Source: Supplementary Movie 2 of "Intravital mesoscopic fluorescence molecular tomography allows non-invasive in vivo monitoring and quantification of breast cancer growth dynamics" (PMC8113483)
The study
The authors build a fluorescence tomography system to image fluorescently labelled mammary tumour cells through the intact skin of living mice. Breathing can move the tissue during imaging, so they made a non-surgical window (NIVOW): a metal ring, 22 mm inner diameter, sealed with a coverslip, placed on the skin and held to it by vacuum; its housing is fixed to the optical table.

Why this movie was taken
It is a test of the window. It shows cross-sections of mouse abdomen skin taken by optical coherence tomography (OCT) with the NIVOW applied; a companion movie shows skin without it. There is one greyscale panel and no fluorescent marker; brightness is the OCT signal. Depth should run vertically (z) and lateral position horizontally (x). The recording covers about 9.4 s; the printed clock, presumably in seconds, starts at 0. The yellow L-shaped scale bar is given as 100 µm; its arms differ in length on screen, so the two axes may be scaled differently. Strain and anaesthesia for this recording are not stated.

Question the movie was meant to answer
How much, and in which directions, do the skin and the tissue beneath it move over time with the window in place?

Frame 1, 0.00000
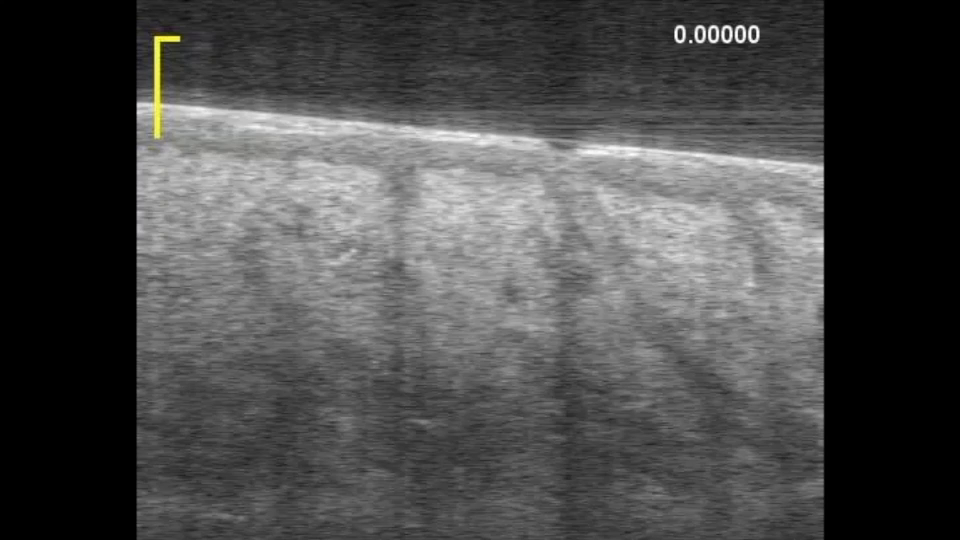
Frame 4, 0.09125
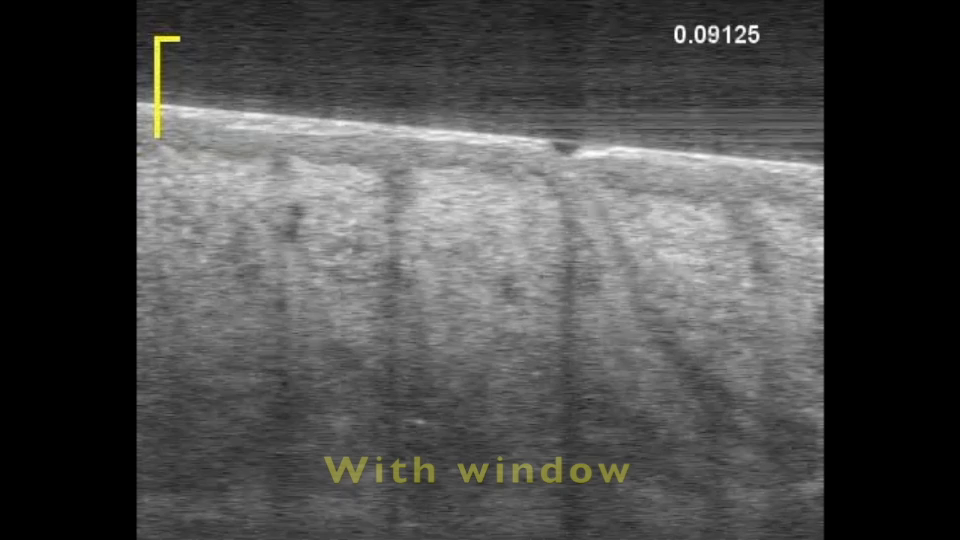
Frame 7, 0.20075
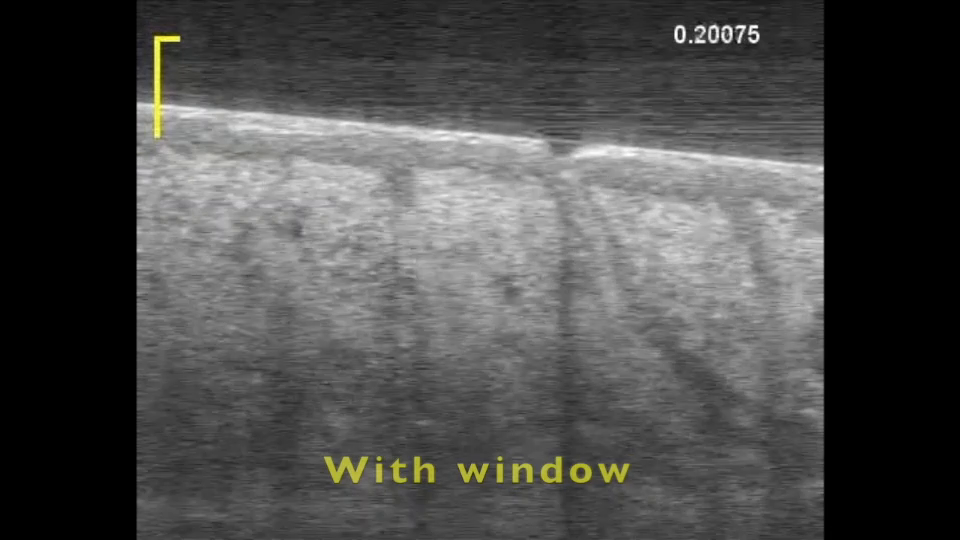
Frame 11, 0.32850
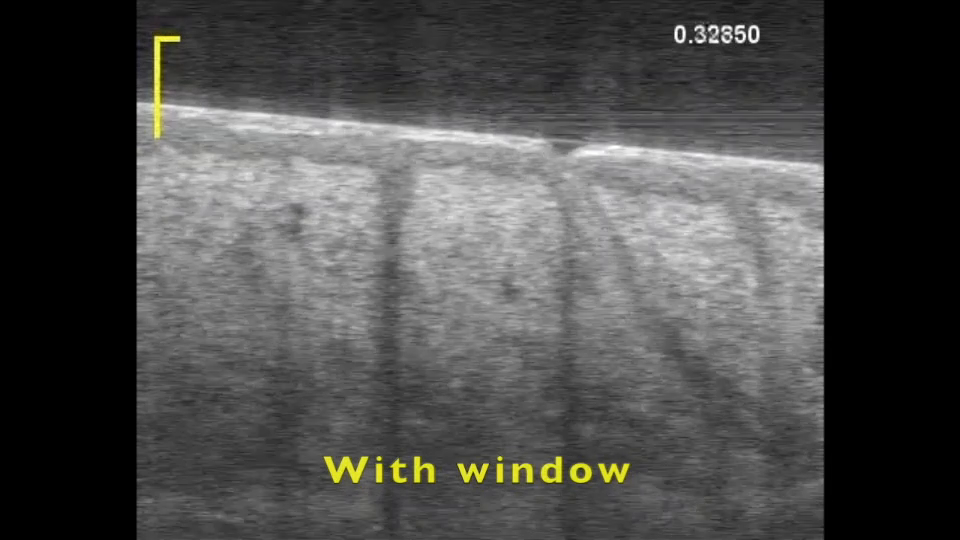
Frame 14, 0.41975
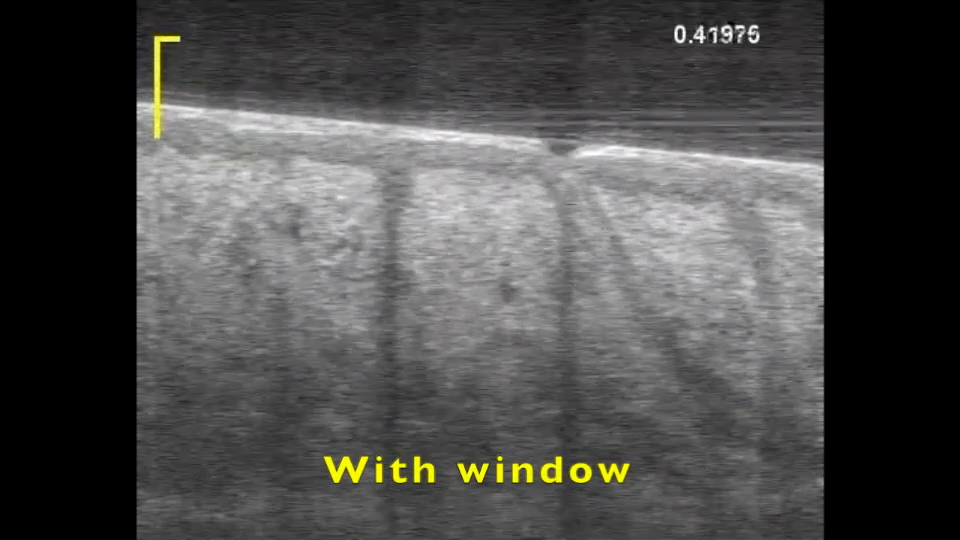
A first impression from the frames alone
The column goes from faint to strong within one clock step, so the 0.44 s cycle may be a slow alias of faster motion. Seen: the column is weak at 0.20075 s and dark through the dermis at 0.21900 s. A similar rapid return occurs between 2.02575 and 2.09875 s (frames 62 and 64). A smooth cycle of 0.44 s would not cross most of its range in 0.018 s. The printed times are multiples of 0.01825 s, and 278 movie frames span about 508 such steps, so the movie probably omits or blends nearly half of the original sections; some clock digits look superimposed. Inference: a faster vibration or alternation between sections, sampled unevenly, could appear as the slow rhythm. A vibration close to the OCT frame rate of about 55 per second would alias to a low frequency in the original data too, but would then change smoothly from section to section, so it would not by itself explain the jump.

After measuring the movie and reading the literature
Slow skin flicker is an aliased fast vibration
In the one recording made with the window, the dark stripe in the skin that seems to pulse every 0.44 s really jumps between neighbouring images, because a side-to-side wobble of about 53 per second is sampled by a beam that appears to sweep in opposite directions on alternate images.

The question was whether skin under the vacuum window pulses slowly, or whether the 0.44 s flicker of a shadowing column stands for something faster. The deciding experiments (raw sections, another frame rate, a mirror trace or a fixed target) cannot be done from the movie; what follows rests on one recording with the window and one without.

The jump is real. Column darkness rises from 18.7 to 32.0 grey levels between frames 7 and 8, successive OCT sections. It is also ordinary: 18 of 46 one-tick pairs change as much, and sections one step apart differ twice as much as sections two steps apart (10.9 vs 5.3). A slow pulse cannot do that.

At the printed times, the 2.234 Hz rhythm has a partner at 25.16 Hz, and the two sum to the Nyquist frequency of the 54.8 per second series. They are one rhythm, partly flipped in sign every second section. Adding parity raises cross-validated explained variance from 44% to 87% and predicts the frame 7-8 step. Across the dermis, 41 of 42 blocks reach a fitted variance above 0.4 with parity.

The lateral motion has a phase that runs linearly across the image, -0.964 cycles in even and +0.959 in odd sections, with a third harmonic three times steeper. A vibration at about 52.6 Hz, written along a beam that sweeps in opposite directions in alternate sections, predicts 0.959 and 2.88. A constant odd/even offset and equal motion in 5 of 5 depth bands fit as well. Two-way scanning is inferred; the paper does not state it.

So the reader was right to suspect fast motion, with two corrections. Dropping sections does not create the slow rhythm, which is present at the original rate. And a vibration near the frame rate can produce jumps, once alternate sections are swept in opposite directions.

The source is less certain. Without the window the 2.235 Hz flipping pattern is absent, but a related oscillation at 1.63 and 4.89 Hz has a 1:3 pair of phase slopes close to those expected for the stated 4.57 ms sweep, and a similar harmonic waveform. Against this, its amplitude fades, one slope narrowly misses, a weak second harmonic does not fit, and a 0.54 Hz fundamental fits almost as well. I favour the instrument at about 60%; table, animal and vacuum hardware remain open.

The paper plots lateral motion in Fig. 1e without discussing vibration. Its claim that breathing motion is strongly reduced is untouched. The principle is known from rolling-shutter imaging. This is an imaging artefact, not biology.

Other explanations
Genuine slow 0.44 s tissue rhythm, about 3%. For: a strong 2.23 Hz line at true times. Against: phase slopes reversing with parity in the 42-block fit, the smooth model failing to predict 7->8, and breathing spikes about every 1.05 s in Fig. 1e.

Rhythm created only by dropping sections in the movie, about 3%. For: 1.835 sections per frame; 4.70 Hz on uniform time is such an alias of 25.16 Hz. Against: with true times 2.234 Hz persists in the column.

Alternation between sections with another cause (e.g. two-way hysteresis alone), about 1%. For: constant +/-0.91 px offset. Against: a constant offset gives no 2.235 Hz modulation or phase ramp.

Given the fast vibration, its source: scanner or mains 60%; table or animal vibration near 53 Hz unaffected by the window 25% (for: rigid with depth, column darkness also locked to it); window or vacuum hardware 15% (against: a related oscillation without the window; for: frequency and pattern in Movie 1 are not identical).

Speckle or compression noise, under 1%: phase residual 0.06 rad; permutation maximum R2 0.108 vs 0.56 in Movie 1.

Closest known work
Nearest opened: PMC10347156 (passages read), a vibrating rolling-shutter camera: rows are exposed in sequence, so high-frequency vibration can be recovered from a low-frame-rate sequence. Same principle (position in the frame is time). Differs: camera, no alternating sweep, no skin OCT. What is left as new is only the application to this recording.
PMC6201912 (searched inside; opening seen): within-frame warp of raster-scanned retinal AO-SLO/OCT from eye motion. Same class of artefact; different cause.
PMC12638214 (passages read): analog scanner interfaces in OCT are susceptible to electromagnetic interference, with jitter-like artefacts; but its authors suggest the noise may not reflect real mirror movement, so support for a scanner source is weak.
PMC9519743 (not opened, opening seen): misalignment of alternate-direction scans in photoacoustic microscopy, like the +/-0.91 px offset.

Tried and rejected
Uniform movie timing gave misleading 4.70 and 0.24 Hz lines; replaced by clock times.
First Movie 1 tracking was superseded by 2D tracking.
Movie 1 search assuming the odd/even flip: 0.02-0.04 px at 2.235 Hz, while an injected 1.8 px signal was recovered at 1.3 px, so the Movie 2 pattern itself is absent there. Without the flip assumption, 1.63 and 4.89 Hz appeared; this was a second, post hoc search.
4.57 ms sweep for Movie 2 (about 217 Hz, 0.991 cycles): outside 0.947-0.974.
'Identical amplitude and waveform with and without window', in my first report: weakened after time-chunk bootstrap to a similar waveform and approximate amplitude.

